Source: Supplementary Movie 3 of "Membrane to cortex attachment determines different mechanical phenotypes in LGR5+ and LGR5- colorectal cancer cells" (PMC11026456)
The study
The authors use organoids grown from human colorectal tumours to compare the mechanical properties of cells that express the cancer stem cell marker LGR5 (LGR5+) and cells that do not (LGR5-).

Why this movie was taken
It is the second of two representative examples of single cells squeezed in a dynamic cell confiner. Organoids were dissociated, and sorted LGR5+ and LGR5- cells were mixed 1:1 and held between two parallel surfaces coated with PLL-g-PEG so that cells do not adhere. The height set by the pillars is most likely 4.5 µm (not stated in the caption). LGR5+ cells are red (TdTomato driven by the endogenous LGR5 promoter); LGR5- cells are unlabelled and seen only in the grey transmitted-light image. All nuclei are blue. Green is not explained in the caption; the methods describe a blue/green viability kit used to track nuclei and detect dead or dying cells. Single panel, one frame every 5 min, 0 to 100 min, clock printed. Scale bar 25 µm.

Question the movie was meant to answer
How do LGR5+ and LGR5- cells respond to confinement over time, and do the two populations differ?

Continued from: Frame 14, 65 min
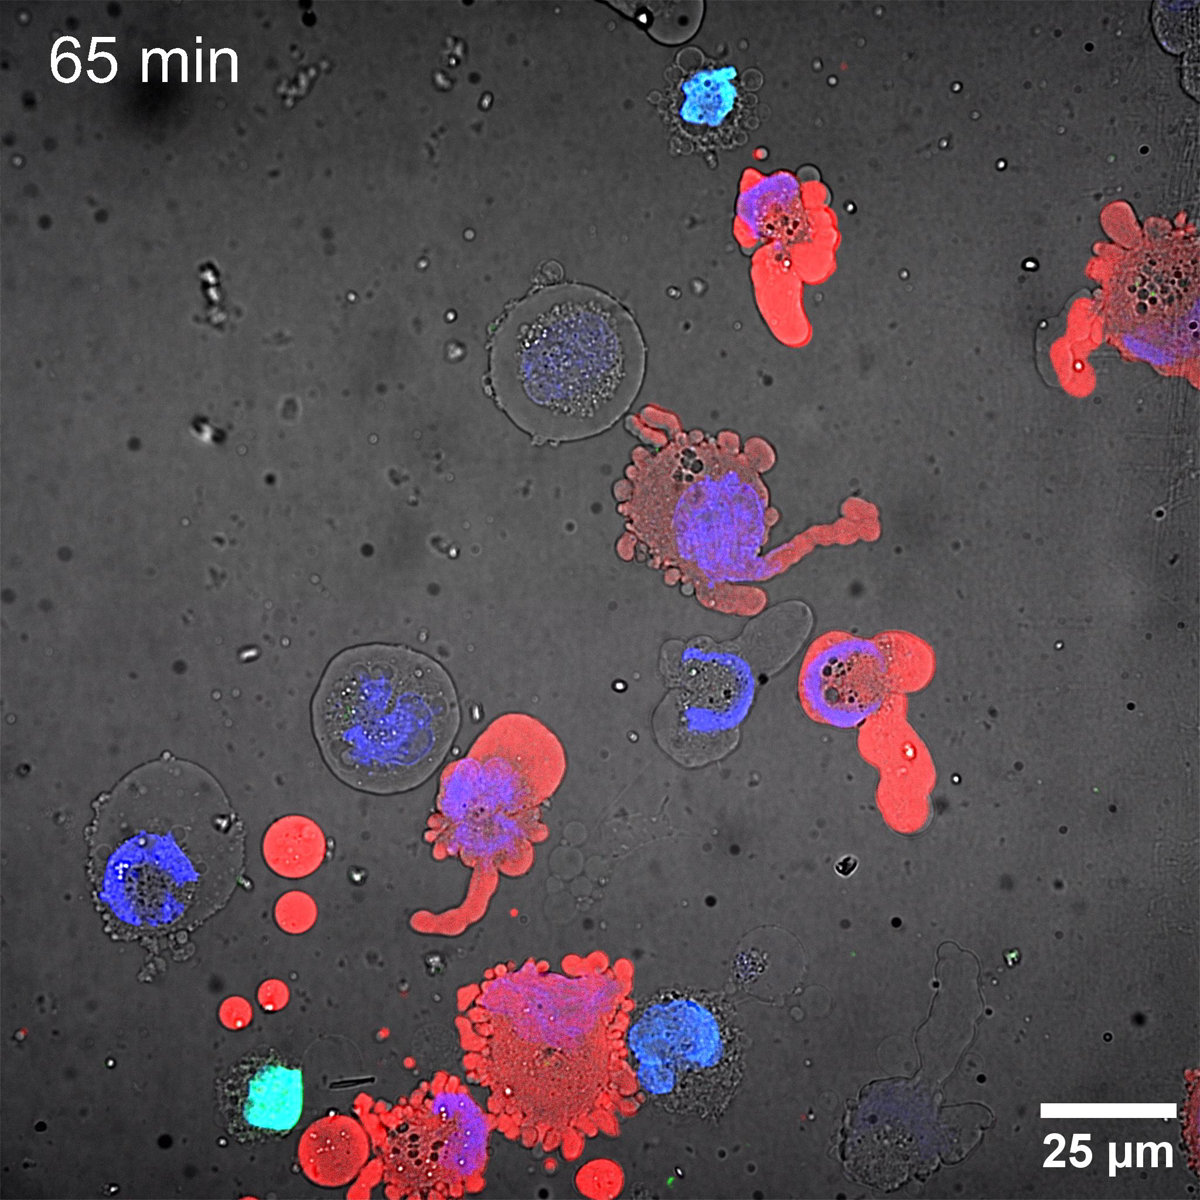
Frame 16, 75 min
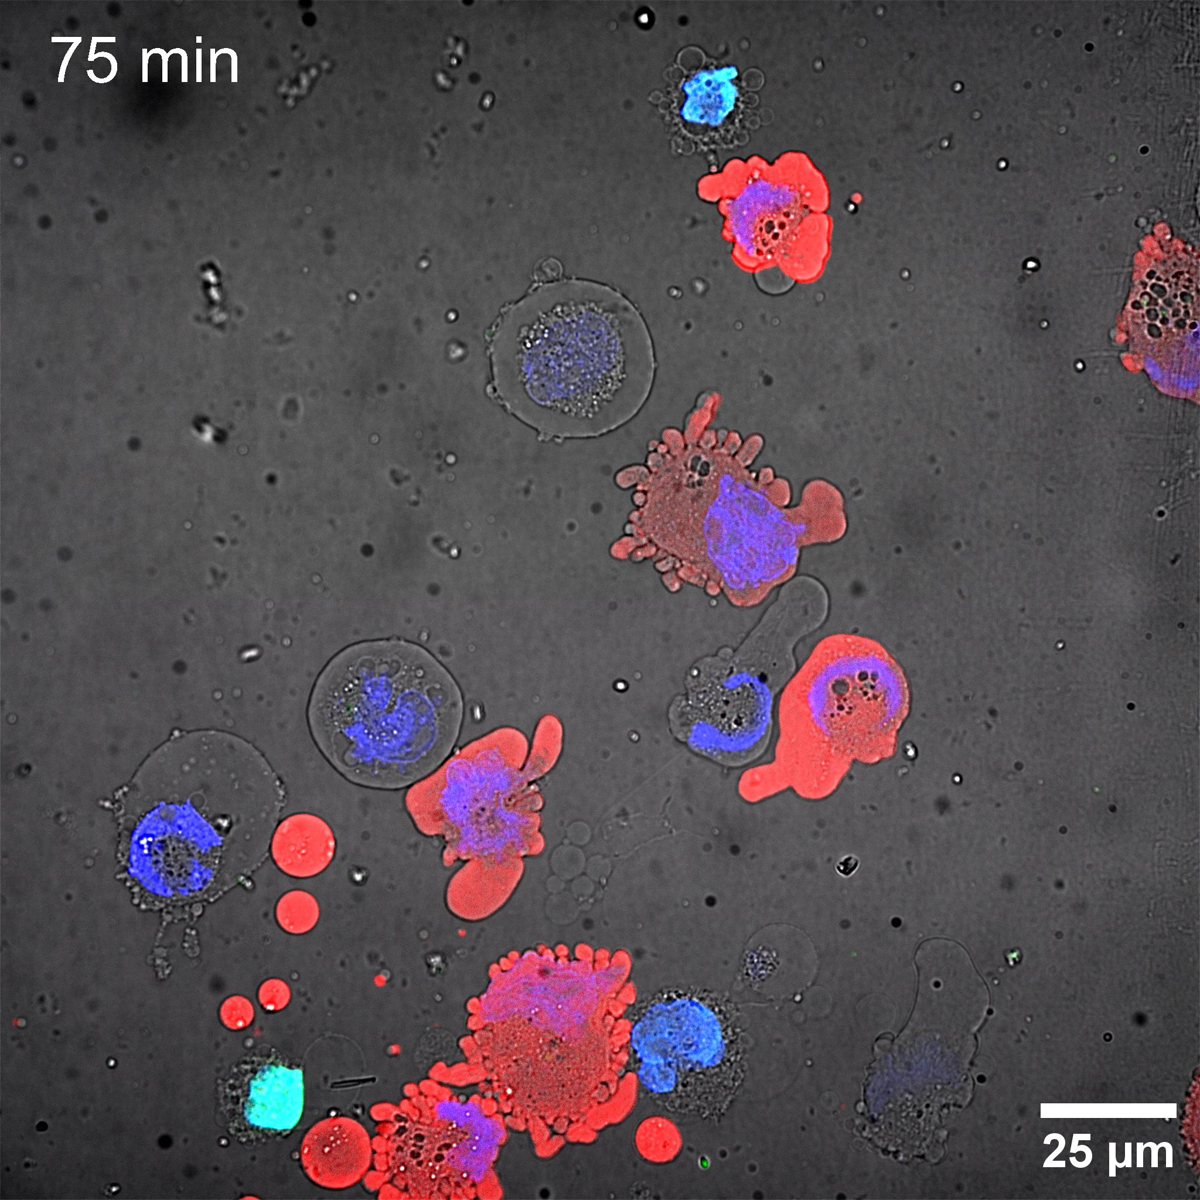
LGR5+ nuclei seem to spring back once the outflow drawing them changes. In the central cell, the slender arm is replaced by a short, necked bleb by 70 min; the long nuclear taper is gone, leaving a ragged edge and then a small point at the neck. The LGR5+ cell at the field edge shows the same in one step: at 70 min its nucleus reaches into the neck of a large hooked arm, and by 75 min the arm has been withdrawn and the nucleus lies back in the body. That suggests a partly elastic nucleus held back at a narrow opening. The cell with the ring-shaped nucleus merges its outflow into one broad arm, then by 75 min recovers it and fills a sheet on another side.

LGR5- behaviour stays mixed. The crescent-nucleus cell retracts its long bleb and regrows one in almost the same direction, perhaps through a persistent weak point. The quieter cell beside the anucleate TdTomato bodies moves again after a 45 min pause, advancing about 7 µm, clear side leading while its trailing cluster of small blebs stretches out behind; those bodies barely move, so slow self-driven migration is possible. The pale cell widens its protrusion, while the two round cells make no protrusions. No new nucleus becomes strongly dye-positive.

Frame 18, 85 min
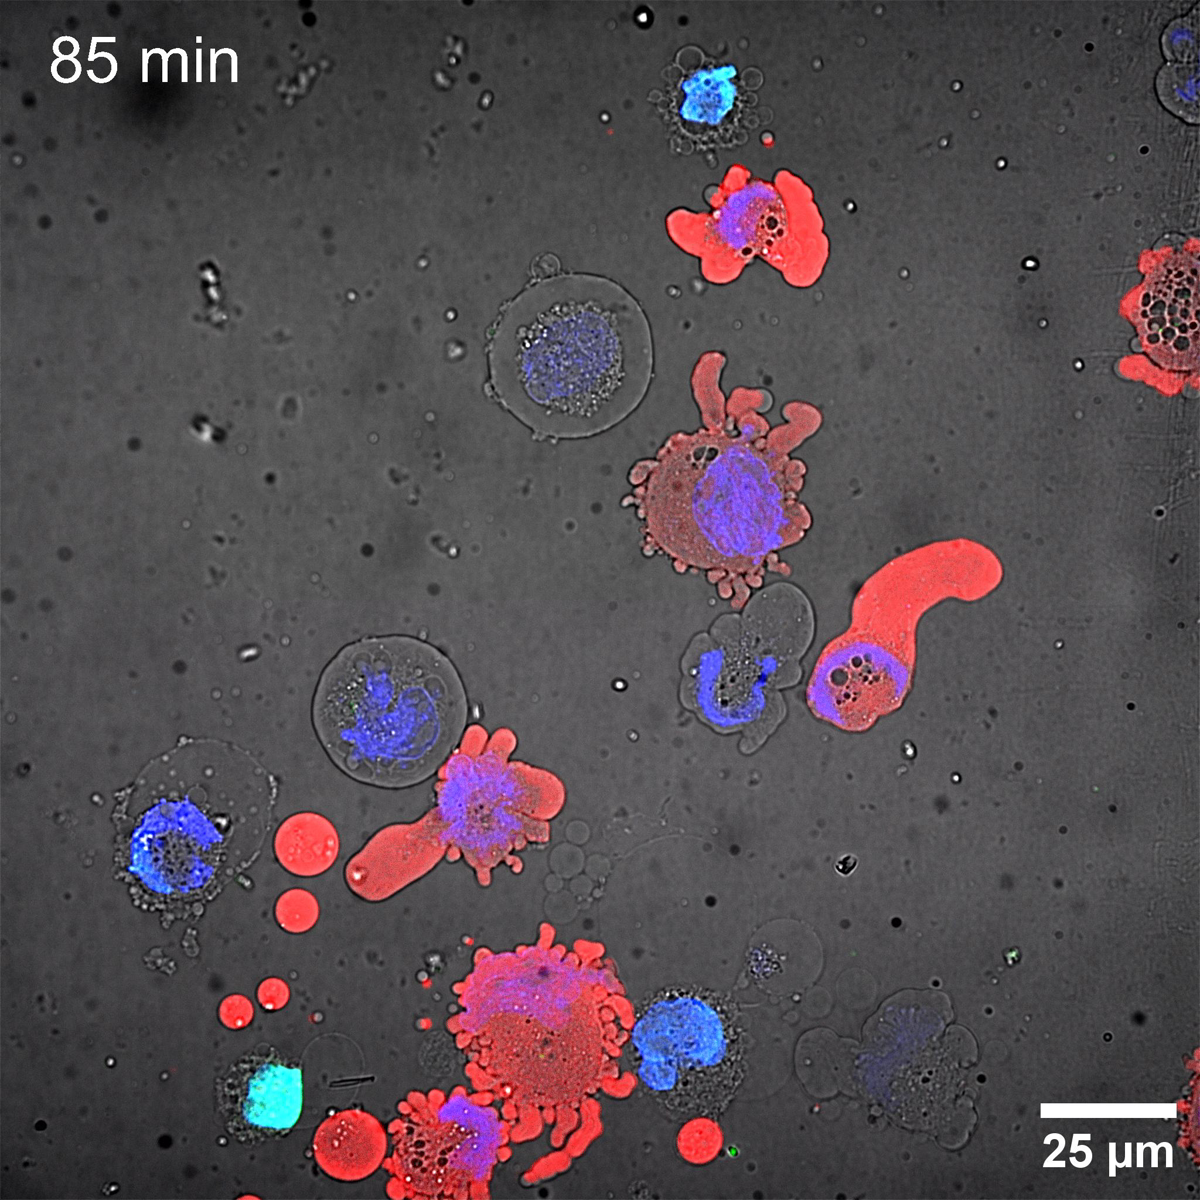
LGR5+ cells can still gather almost all their displaced cytosol into a single outlet at 85 min. The ring-nucleus cell fills a broad sheet plus a necked bleb by 80 min, then swaps both for one curved arm about 35 µm long. Its nucleus becomes an arch at the arm's base without entering it. The central cell's nucleus, pointed at 80 min, relaxes to a smooth oval, supporting elastic recoil, although a small nuclear-stained spot near the new blebs could be a herniated piece.

The LGR5- cell I thought might be migrating stops and begins to fail. By 80 min its stretched trailing blebs have torn free, and the dead-cell dye appears in its nucleus, first along the trailing and lateral side, then more strongly by 85 min as its clear region shrinks. Tearing of the tail may have opened the membrane, though 5 min sampling cannot order the two events. The crescent-nucleus LGR5- cell and the pale cell swap long protrusions for several lobes, and the two round cells stay quiet. One anucleate body shifts about 8 µm beside growing LGR5+ blebs, so displacement can be passive.

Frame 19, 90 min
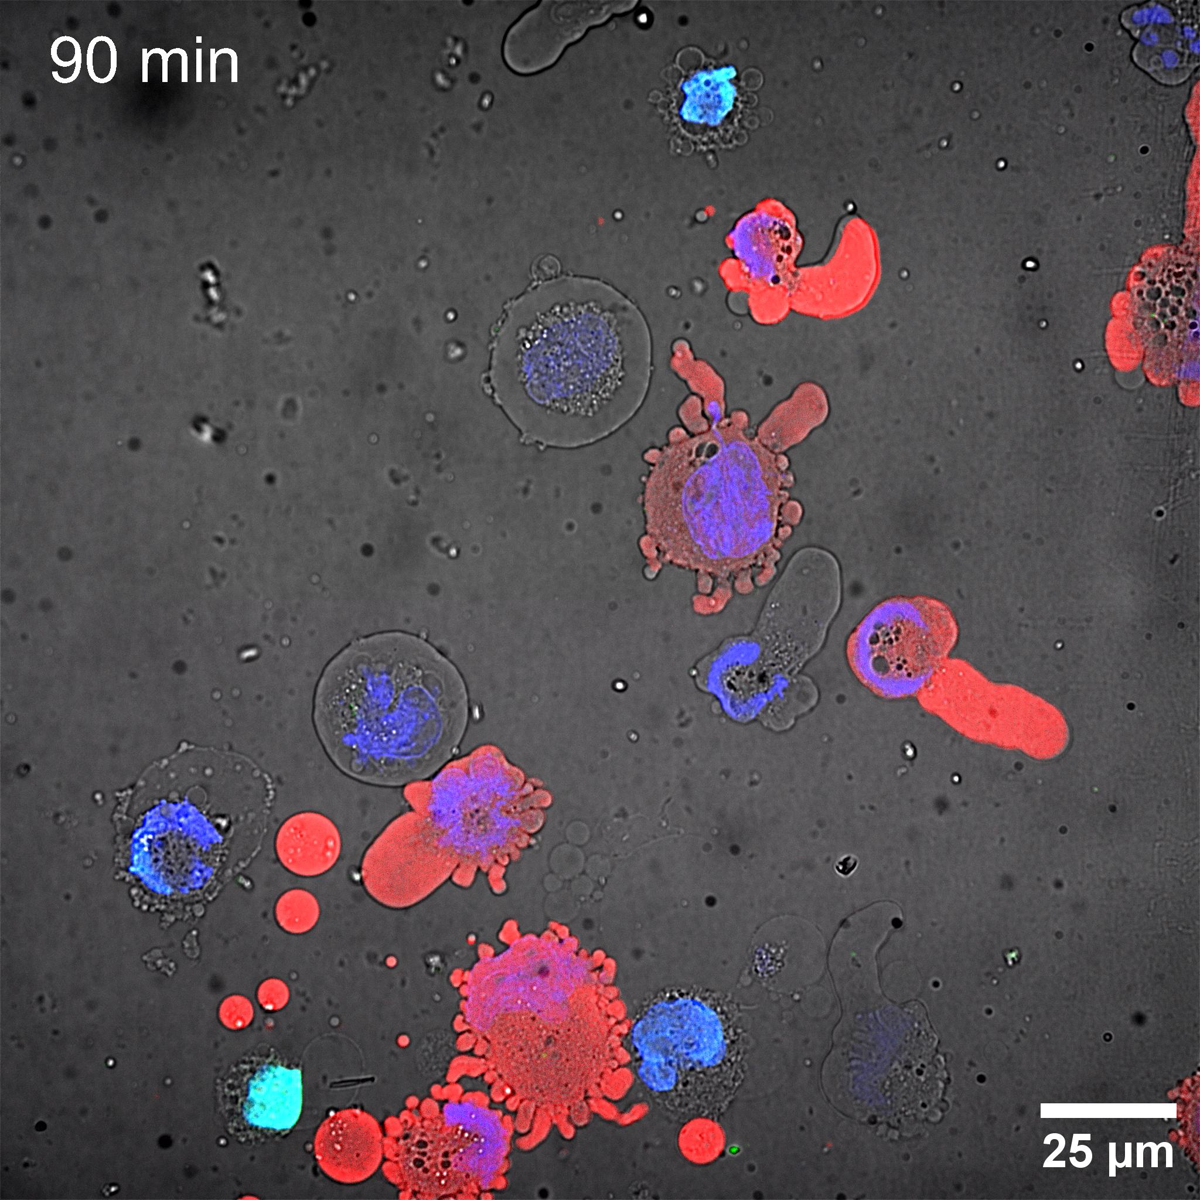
Squeezing now draws an LGR5+ nucleus into a narrow outlet without carrying most of it out. In the central cell, the small nuclear-stained spot from 85 min becomes a knob at the base of a slender arm, joined by a thin thread to the otherwise oval nucleus. This makes a tethered herniation more likely than a detached piece; a stiff nucleus squeezed through a tight neck would probably deform this way.

The ring-nucleus cell recovers its arm within 5 min and extends one about 28 µm long elsewhere, with its nucleus now away from the outlet. The uppermost cell gathers its lobes into a hooked arm. Clear caps on some blebs probably reflect movement between channel exposures, not TdTomato exclusion.

The crescent-nucleus LGR5- cell and the pale cell also each merge lobes into one long protrusion, so some LGR5- cells make equally fast switches. The two round cells stay quiet. The failing cell's nucleus keeps taking up dead-cell dye while its clear edge crumples and draws in, as expected if a leaking membrane can no longer hold pressure. No other nucleus becomes newly dye-positive.

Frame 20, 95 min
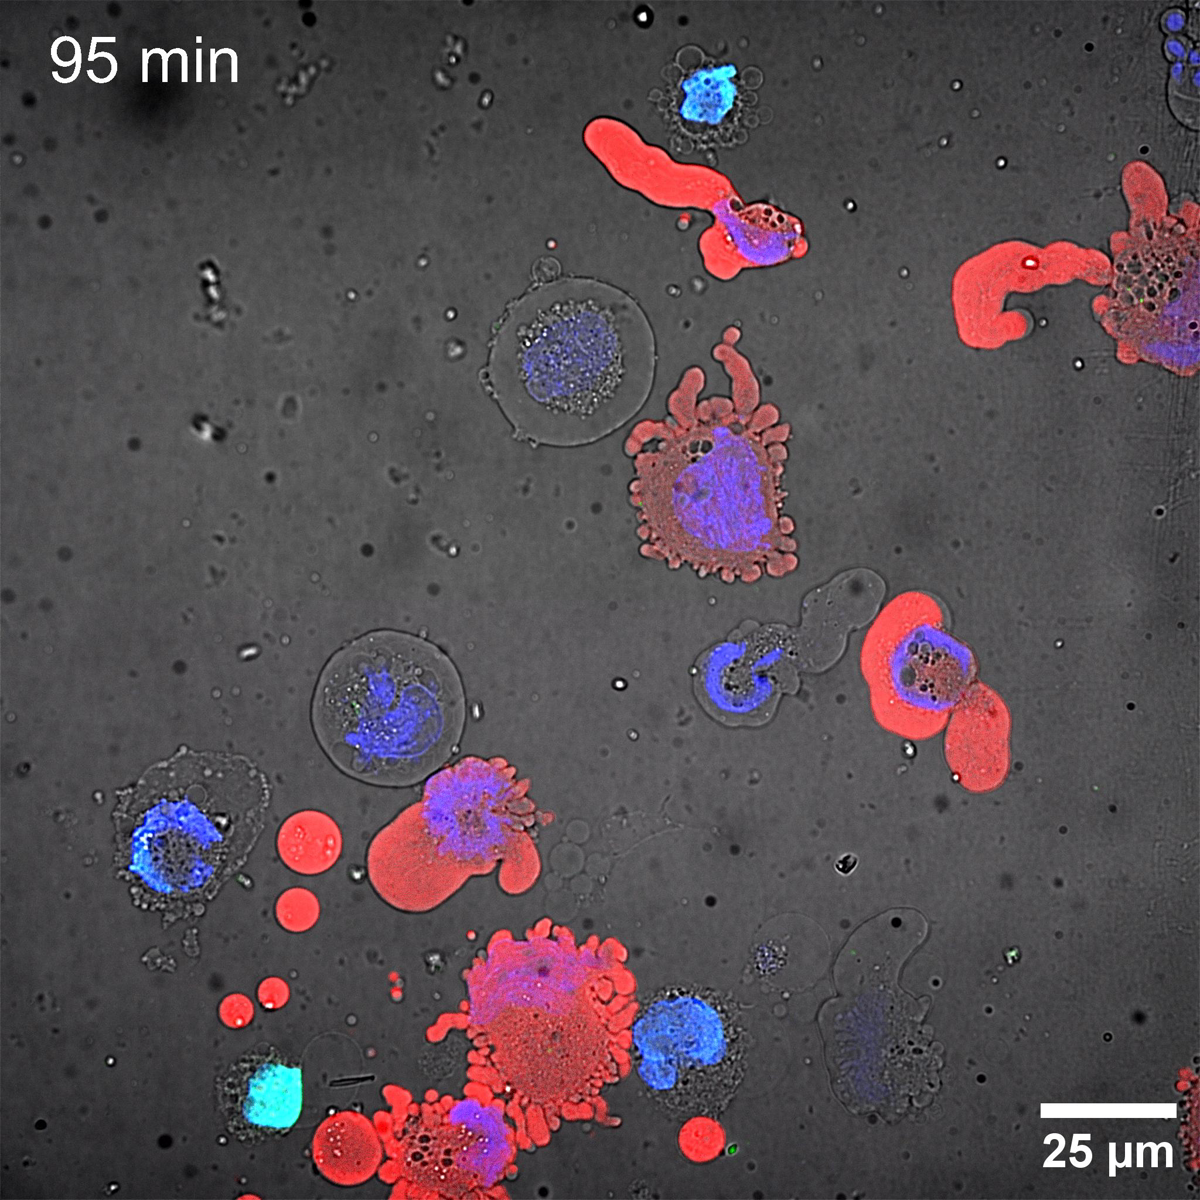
The central LGR5+ cell recovers its nuclear herniation: the knob and thread seen at 90 min are gone, leaving a blunt corner on the nucleus as the arm at that site persists and another withdraws. This supports a tethered, partly elastic nucleus, though envelope damage can't be judged here.

Other LGR5+ cells again reroute cytosol within 5 min. The uppermost cell empties its hooked arm and sends one of about 30 µm the opposite way, its nucleus tapering toward the new neck. The cell at the field edge extends a hooked arm roughly 45 µm along its curve, as its previous arm shrinks to a short bleb. The ring-nucleus cell shortens its arm to a necked bleb and fills a sheet on the opposite side, so two outlets can share the outflow.

The crescent-nucleus LGR5- cell keeps its direction, but its protrusion narrows into joined lobes, perhaps from local cortical contraction. The pale cell's protrusion broadens; the two round cells stay quiet. The failing LGR5- cell's nucleus stains still more with the dead-cell dye and its outline grows more ragged. No other nucleus becomes dye-positive.

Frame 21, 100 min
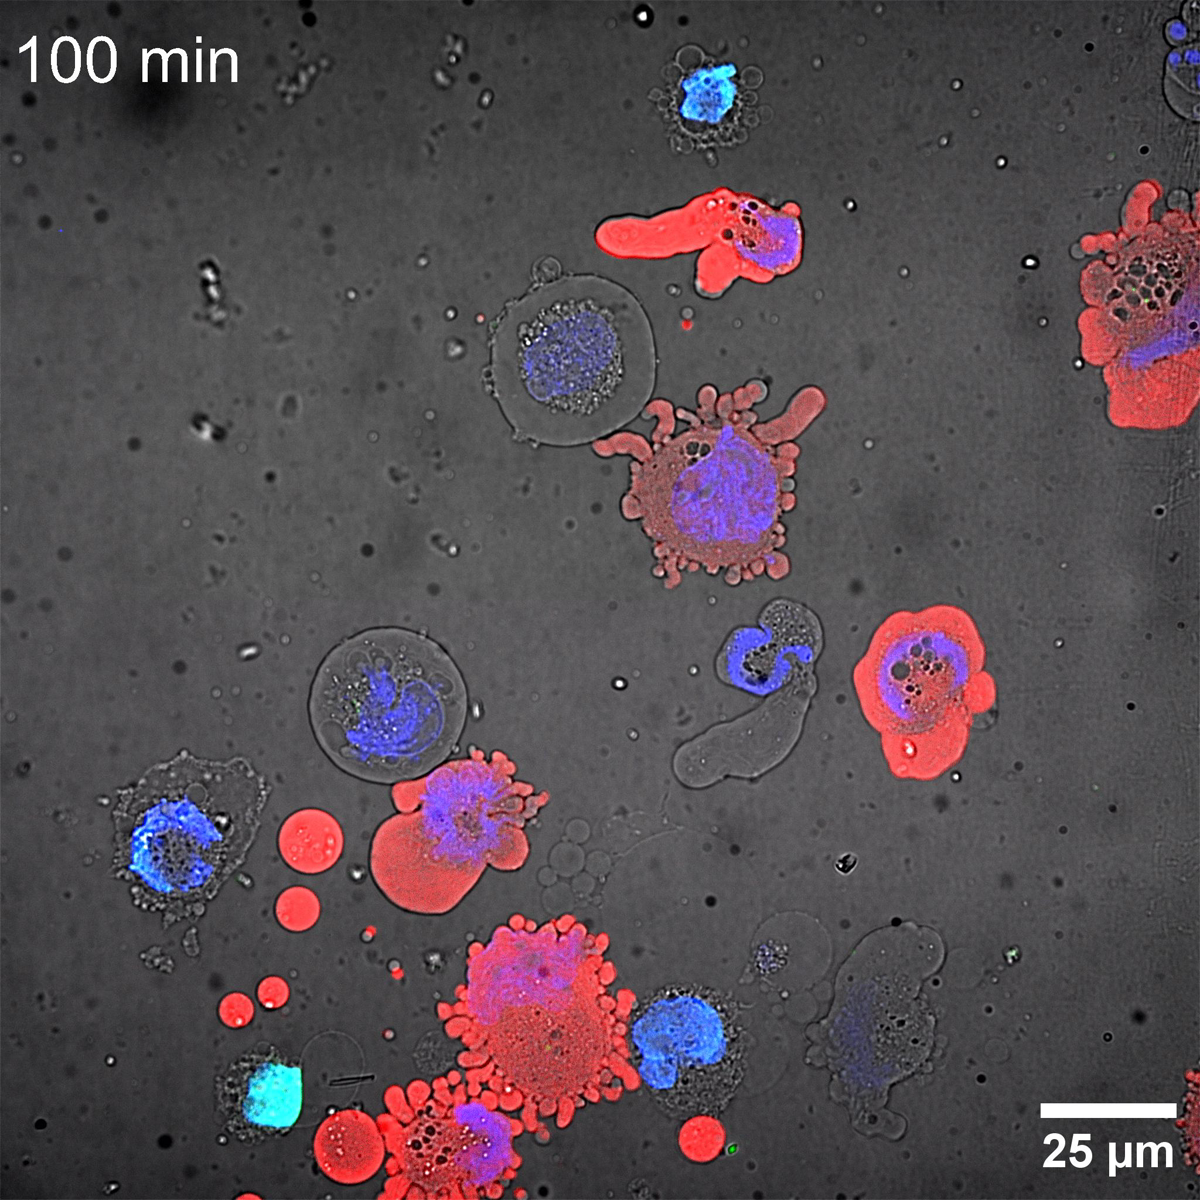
Most LGR5+ cells end 100 min of squeezing still able to recover and redirect much of their displaced cytosol. The cell at the field edge takes back its 45 µm hooked arm within 5 min and fills broad lobes along its lower side. The uppermost cell swaps its necked arm for a shorter, wide-based one, and its nucleus loses its taper and gathers on the far side, again suggesting elastic recoil. The ring-nucleus cell spreads its outflow into a sheet around most of its body. The central cell replaces its arm with another, and a small nuclear-stained spot beside a bleb may be a new herniation. The LGR5+ cell near the anucleate bodies instead keeps the broad lobe it has held for at least 10 min, now about 18 µm wide, so recovery is not always fast.

The crescent-nucleus LGR5- cell matches the quick cells: it reverses its protrusion into a 30 µm arm, its nucleus reaching toward the neck. The pale cell shortens its main lobe and blebs opposite. The two round LGR5- cells stay quiet without dead-dye signal, though the upper one is now about 32 µm wide, while the failing cell's nucleus stains as strongly as the weaker of the cells dead from the start. Sustained blebbing is thus more uniform among LGR5+ cells here, but not exclusive to them; so few cells can't establish a survival difference.

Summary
Confined tumour cells put cytosol under pressure. Where the contractile cortex tears or releases the membrane, cytosol flows out as a bleb, and retraction follows, probably once a new cortex forms. Both populations were already blebbing at 0 min. From 5 to 40 min, several LGR5+ cells gathered blebs into one arm, up to about 35 µm long, as the ring-nucleus cell shows at 40 min. They repeatedly withdrew and redirected such arms within 5-10 min, through 100 min; others kept short blebs, and one held a broad lobe from 90 to 100 min.

LGR5- cells diverged. The crescent-nucleus and pale cells kept switching protrusions, while two others rounded up with clear rims. A third, quieter cell travelled about 27 µm by 25 min, paused, and moved again at 70-75 min. By 80 min its trailing blebs had torn free; from then its nucleus took up dead-cell dye steadily to 100 min as its outline crumpled, probably through membrane failure. Nuclei curled around granular organelles and sometimes tapered or herniated toward outlets, as in the central LGR5+ cell at 90 min, then recoiled. Anucleate TdTomato bodies stayed round, consistent with fragments lacking an active cortex.

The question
The movie answers partly. All the LGR5+ cells that can be followed, about seven, keep blebbing and show no strong dead-dye signal. About five LGR5- cells are mixed: two remain active, two become quiet and round, and one probably fails. Frames at 0, 40, 65 and 100 min show this split. The crescent-nucleus cell's 30 µm arm at 100 min shows that LGR5- cells can respond equally fast, so the difference here is in uniformity, not ability. Even that may not be general: in the companion example (Supplementary Movie 2), one large LGR5+ cell stays nearly round with only small blebs for 100 min, while an LGR5- cell beside it blebs vigorously. Survival is unresolved: numbers are small, three cells were dye-stained from the start, and burst cells would lose cytosolic TdTomato and pass for LGR5-. Cortical tension and stiffness were not measured.

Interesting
1. The upper round LGR5- cell widens from about 23 to 32 µm between 0 and 100 min, and the other round one from about 27 to 28 µm between 50 and 80 min. Three anucleate TdTomato bodies also widen, by about 12-22% between 10 and 100 min. Part of the trend may therefore be passive, from a slowly falling gap or more dilute medium, with failing volume control adding to it in the upper cell. The widening is clear, its cause uncertain. Gap-height and volume imaging, with osmotic or ion-channel perturbation, would test it.

2. Round clear vacuoles accumulate in several LGR5+ cells from about 40 min. In the visible part of the field-edge cell they cover about 2 µm² up to 30 min and about 30 µm² by 80-85 min; the crescent-nucleus LGR5- cell has smaller ones. They could be macropinosomes or swollen endosomes that take up membrane as blebs retract. I am fairly sure they enlarge, though focus may contribute. Fluorescent dextran and a membrane dye would show their origin.

3. The central LGR5+ nucleus pushes a threaded knob toward an arm at 90 min and has recovered it by 95 min; smaller projections appear there at 25 and 40 min, and a lobed LGR5- nucleus holds a knob at a bleb base over the first 15 min. This suggests a tethered, elastic nucleus in both populations; I am fairly sure of the recovery, but not whether the envelope ruptured. An NLS reporter and cGAS imaging, with lamin A/C depletion, would test both.

